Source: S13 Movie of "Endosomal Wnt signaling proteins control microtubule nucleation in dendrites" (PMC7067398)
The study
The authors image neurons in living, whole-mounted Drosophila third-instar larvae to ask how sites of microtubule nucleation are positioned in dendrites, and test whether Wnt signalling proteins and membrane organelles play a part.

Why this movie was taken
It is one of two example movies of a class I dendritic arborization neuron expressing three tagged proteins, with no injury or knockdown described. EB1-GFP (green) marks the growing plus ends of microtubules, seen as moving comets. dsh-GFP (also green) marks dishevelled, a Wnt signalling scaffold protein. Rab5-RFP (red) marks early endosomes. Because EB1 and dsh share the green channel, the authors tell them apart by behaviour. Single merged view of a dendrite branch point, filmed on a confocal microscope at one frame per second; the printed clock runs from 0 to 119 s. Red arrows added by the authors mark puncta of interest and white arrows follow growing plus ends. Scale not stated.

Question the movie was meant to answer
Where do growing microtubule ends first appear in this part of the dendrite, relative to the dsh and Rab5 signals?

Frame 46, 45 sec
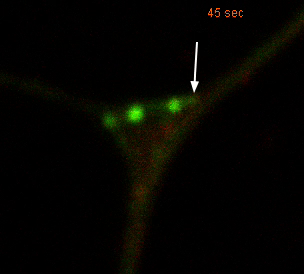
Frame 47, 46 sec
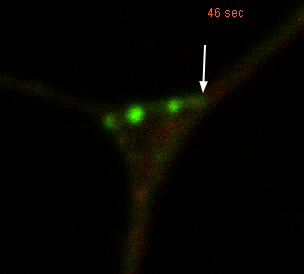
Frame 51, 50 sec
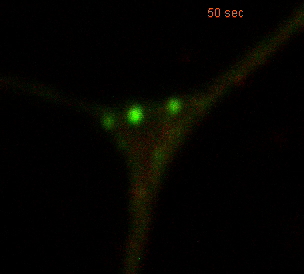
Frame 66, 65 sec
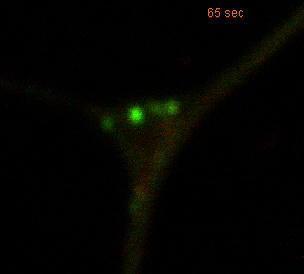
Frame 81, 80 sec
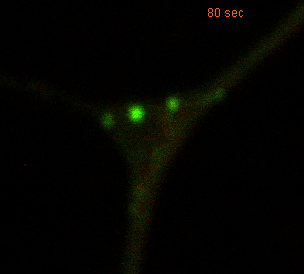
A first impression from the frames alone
Second growth episode fills backward before a comet leaves outward, which may mean two plus ends growing in opposite directions. Seen: at 61 s the gap between the two puncta is nearly clear. At 64 s a GFP bulge sits on the junction side of the punctum near the thick branch. At 65 s it is broader and reaches toward the brightest punctum. At 68 s the gap still holds GFP and the second punctum is swollen on its outer side, and by 71-74 s a streak and then a tip lie in the branch mouth. Established: EB1 marks growing plus ends, so one outward-growing tip should not extend inward first. Inference: one origin near the second punctum may have sent a short-lived plus end inward and a lasting one outward, with only the outward one surviving. That would be a local view of how uniform polarity is selected after nucleation. A tip rising obliquely into focus, or a transient gathering of dsh, could look the same.

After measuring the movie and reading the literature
Microtubule growth signal spreads inward before leaving outward
In one event at a fly dendrite branch point, the growth-marker signal first spread about half a micrometre inward from one signalling spot, stayed there for a few seconds, then left as a comet in the opposite direction; this movie cannot show whether that was one growing end or two.

The cause cannot be tested here: there is one focal plane, EB1 and dsh share a colour, and one event. What is seen is secure. After the authors' annotated comet has gone, the gap between the two puncta is at baseline. At 63 s green signal appears against the inner side of the punctum near the thick branch. It spreads toward the brightest punctum, fills much of the gap at 65-68 s, and drains as a comet emerges on the outer side. The gap peaks ten standard deviations above quiet frames, and its inner edge, measured against each frame's own maximum, moves about 8 pixels inward before retreating, roughly half a micrometre by the Fig 7A bar (inferred). The earlier event mainly fills from the brightest punctum outward, so the measurement separates the two patterns, although a weak excess also lies inward of that punctum at 39-41 s.

The reader proposed one origin sending two opposite plus ends. The outward signal appears only at 68 s, about five seconds after the inward one, so simultaneous starts are not seen. Along the path, the gap loses about what the outer comet gains, but wider box totals vary more and do not settle it. The outward front first moves at about 6 px/s, then under 2 px/s, more like a filament coming into focus or being released than plain growth. I lean, at even odds, to one microtubule tilted in depth or held at its tip while its decorated part lengthened inward. Two sequential plus ends remain possible. A focus dip at 62-63 s and a 1-3 pixel movement of the punctum blur the very start.

Elsewhere the pattern is uncommon. One start in S9 lengthens at both ends over its dsh punctum for about three seconds before a single comet leaves. Two starts in S14 and one in S8 lengthen forward only, by eye. With this movie that is two of six starts; S15 was only sampled.

Fig 7A shows only the first event, and the passages read do not discuss start direction at one punctum. Comets in both directions from an endosome-linked centre are known from worm dendritic growth cones, and start bias and steering from the fly cell body. At most this is one new case of a known kind. Two-colour imaging with fast z-stacks, counting inward and outward starts, would decide.

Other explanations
1. Two plus ends from one site, a brief inward and a lasting outward one (0.25). For: the edge truly moves inward, at about 0.1-0.2 um/s (inferred scale), plausible for a plus end, then retreats. Against: outward signal appears about 5 s after inward signal (P2 could hide about 2 s of it); one event here.
2. Minus-end growth (0.05). The Methods exclude comets originating from a growing minus end, so EB1 need not mean a plus end. The inward speed seems fast for it (established knowledge, not tested).
3. One outward track from P1 or earlier (0.03). Against: at 63-64 s the half of the gap near P1 is at baseline; the authors' 40-46 s event, in the same measurement, does fill from P1 outward.
4. Transient dsh gathering or P2 movement (0.08). For: P2 shifts 1-3 px and EB1 and dsh share a colour. Against: the signal is followed by a comet and is much wider than the shift.
5. Focus change or a tip rising into focus with no inward growth (0.09). For: focus dip at 62-63 s, only one plane. Against: no mid-gap fill at the 75-79 s brightness jump.

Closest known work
Nearest: PMC7375809 (passages opened). In C. elegans PVD dendritic growth cones, a RAB-11 endosome-linked organising centre sends comets both toward the cell body and toward the tip; it cites Yoong et al. 2020 for the same in fly dendrite growth cones. Same: opposite starts from one endosome region. Differs: growing tip, many comets, population counts. Left as new: only the suggestion that a single dsh punctum at a mature branch point may do this, from one event.
PMC7394546 (passages opened): fly class I soma; Golgi-derived comets have a directional start bias and later turn. Differs: soma, Golgi.
PMC11703082 (passages opened): Wnt ligands and branch-point nucleation; counts spawning; no opposite pair found in passages read.
PMC3570434 (passages opened): dendrite polarity matures from mixed to minus-end-out; population level.
PMC5940173 (abstract only): kinesin-2 steering and Apc2 at branch points.

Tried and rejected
Tested and set aside: repeated or spliced frames; a fixed spot that merely brightens past a threshold (own-maximum edge, peak and centroid all move); a track starting at P1; whole-field focus as sole cause. The red gap signal rises with green (17.9 to 22.6), probably bleed-through or compression, and was not read as Rab5 arrival. Which way the cell body lies is not known, so the outward comet cannot be called plus- or minus-end-out. The S9 profile was not background-subtracted, and frame 39 there is out of focus. Not testable here: depth, separate colours, frequency of inward starts.

